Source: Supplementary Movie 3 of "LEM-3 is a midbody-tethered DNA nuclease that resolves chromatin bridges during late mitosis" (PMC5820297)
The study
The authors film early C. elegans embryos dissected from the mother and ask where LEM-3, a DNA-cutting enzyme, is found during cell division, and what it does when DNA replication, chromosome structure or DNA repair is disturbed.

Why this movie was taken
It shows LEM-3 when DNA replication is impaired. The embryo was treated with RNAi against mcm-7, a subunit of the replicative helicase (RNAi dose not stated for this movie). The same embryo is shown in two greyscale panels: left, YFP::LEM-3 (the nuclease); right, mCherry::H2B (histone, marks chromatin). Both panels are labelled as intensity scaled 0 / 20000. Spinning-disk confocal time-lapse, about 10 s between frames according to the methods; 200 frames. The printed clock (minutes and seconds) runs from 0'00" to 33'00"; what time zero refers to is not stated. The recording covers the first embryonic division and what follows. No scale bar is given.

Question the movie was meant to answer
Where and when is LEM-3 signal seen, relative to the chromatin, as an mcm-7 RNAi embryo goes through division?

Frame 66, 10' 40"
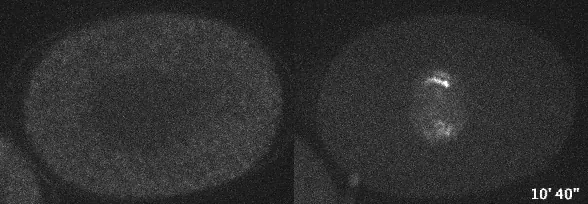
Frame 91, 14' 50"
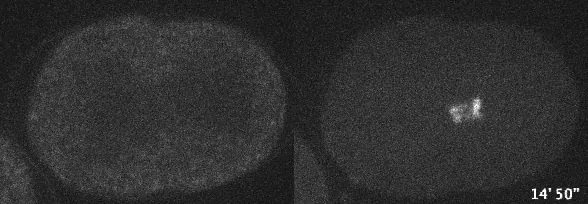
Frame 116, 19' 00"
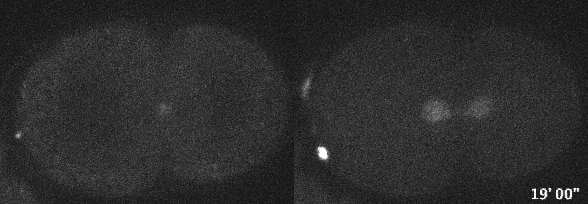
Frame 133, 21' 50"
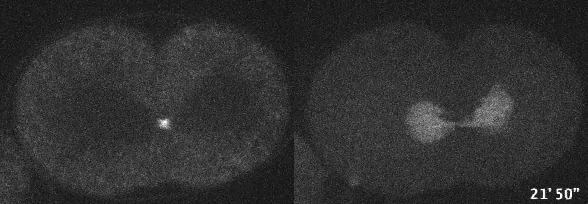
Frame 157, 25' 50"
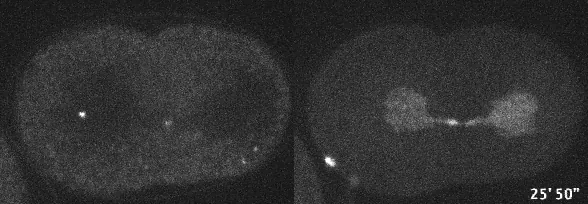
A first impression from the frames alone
LEM-3 reaches the midzone early and accumulates strongly when sister chromatin is trapped. Frames: a LEM-3 haze lies between the separating masses by about 15'20", one minute after anaphase onset, and becomes a compact, bright spot at the thinnest part of the bridge by 21'50". The notes compare this with nearly 5 min, and about a third of the peak, in the study's untreated embryo. Inference: the midbody sets the place, and trapped DNA sets the timing and amount. The haze precedes a compact midbody, so LEM-3 may sense lagging chromatin or a midzone signal such as Aurora B before abscission. This is one embryo of each, although the notes cite later work reporting the same trend.

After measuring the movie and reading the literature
Bridge-cutting enzyme arrives early at trapped DNA
When a worm embryo cannot finish copying its DNA, the cutting enzyme LEM-3 gathers sooner and more strongly between the separating chromosomes than in the matched normal embryo, a result the source paper already states, plots and shows with this movie.

What set the timing is untested here: no movie I opened removes bridges from an mcm-7 embryo or follows Aurora B. What can be seen is this.

In the mcm-7 RNAi embryo the gap between the separating chromatin masses is no brighter than cytoplasm through frame 91, then reaches about 1.2-1.3 times cytoplasm by frames 97-110. Averaged over frames 94-109 its excess is 2221 units, against -67 +/- 187 elsewhere in the same images; the untreated embryo gave 356, within its own spread. The haze condenses on the bridge and peaks near 460 s. Peak signal is threefold the untreated by area, twofold by height.

With one measure applied to all movies, haze at 50-100 s is present in 2 of 2 bridge embryos with normal LEM-3 (0.42 and 0.56 of cytoplasm) and in 0 of 2 unperturbed ones (0.08 and 0.06). Some results go the other way. The unperturbed ZEN-4 embryo reaches 0.86 at 200-300 s, above the mcm-7 embryo at that stage (0.76), though its colour channels may leak. In the matched pair, half of own peak comes at 300-310 s versus 340 s, so the later focus is hardly advanced. Histone signal in the gap is weak and equal by 150 s.

That the midzone supplies the place is well supported by the paper: no foci form after cyk-4 plus mcm-7 RNAi although bridges are present. That trapped DNA raises and advances recruitment is supported by its groups and by a later study in which catalytic-site mutants are neither advanced nor increased by mcm-7 RNAi. The Aurora B suggestion stays open. The paper describes phosphorylated LEM-3 as telophase-only with capg-1 RNAi, yet its Supplementary Fig. 7d shows phospho signal in an mcm-7 anaphase, and the phosphosite mutant with capg-1 RNAi lacks the early haze.

The finding is not new. The paper states earlier and stronger accumulation, cites this movie and plots several embryos per group. Figs 6b and S7d show LEM-3 between nuclei in anaphase. The first reader's refutation test, larger treated and untreated groups, was run by the authors, and both differences were significant. What remains is the first-minute timing in one mcm-7 embryo, a small detail needing more embryos.

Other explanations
1. Detection threshold, more LEM-3 becoming visible sooner: contributes (about 35%). Near-equal half-peak times favour it; the larger early share in mcm-7 (20-23% versus 7-13% of own peak) opposes it.
2. Embryo-to-embryo variation: about 15% for this pair alone. Movie 2's earlier, stronger untreated signal supports it; the paper's groups oppose it.
3. Geometry, closer masses concentrating a fixed midzone pool: possible contributor (about 20%); it does not readily give threefold area signal.
4. Expression, laser, bleaching or focus: about 8%. Untreated cytoplasm is slightly brighter.
5. mCherry bleed-through in Movies 1 and 3: about 2%. H2B masses give no YFP signal. Not excluded in Movie 2.
6. Aurora B sets the timing: cannot be decided here.

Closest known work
PMC5820297 (source; opened): same comparison and conclusion, with groups; anaphase midzone LEM-3 shown for mcm-7 in Supplementary Fig. 7d. Differs only in not plotting the first minute for mcm-7.
PMC11975286 (nearest other; opened at passages): repeats earlier and higher recruitment upon mcm-7 RNAi and shows it fails in catalytic-site mutants. Goes beyond this finding.
PMC8160109 (opened at passages): accumulation from anaphase, enhanced and prolonged with bridges.
PMC10131833 (opened at passages): human ANKLE1 starts at the midzone in late anaphase; midbody localisation independent of Aurora B activity.
Left as new: only the timing detail of a haze within about a minute, one mcm-7 embryo.

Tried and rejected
Spot-height onset alone: biased upward, called the untreated embryo positive at 50 s; replaced by area sums with null positions. My first draft used telophase-only phospho-LEM-3 against an Aurora B role; withdrawn, because Supplementary Fig. 7d shows phospho signal in an mcm-7 anaphase. Movie 8 montage was too dark to use. Repeated frames, bleed-through in Movie 3 and a brighter YFP background were checked and rejected.

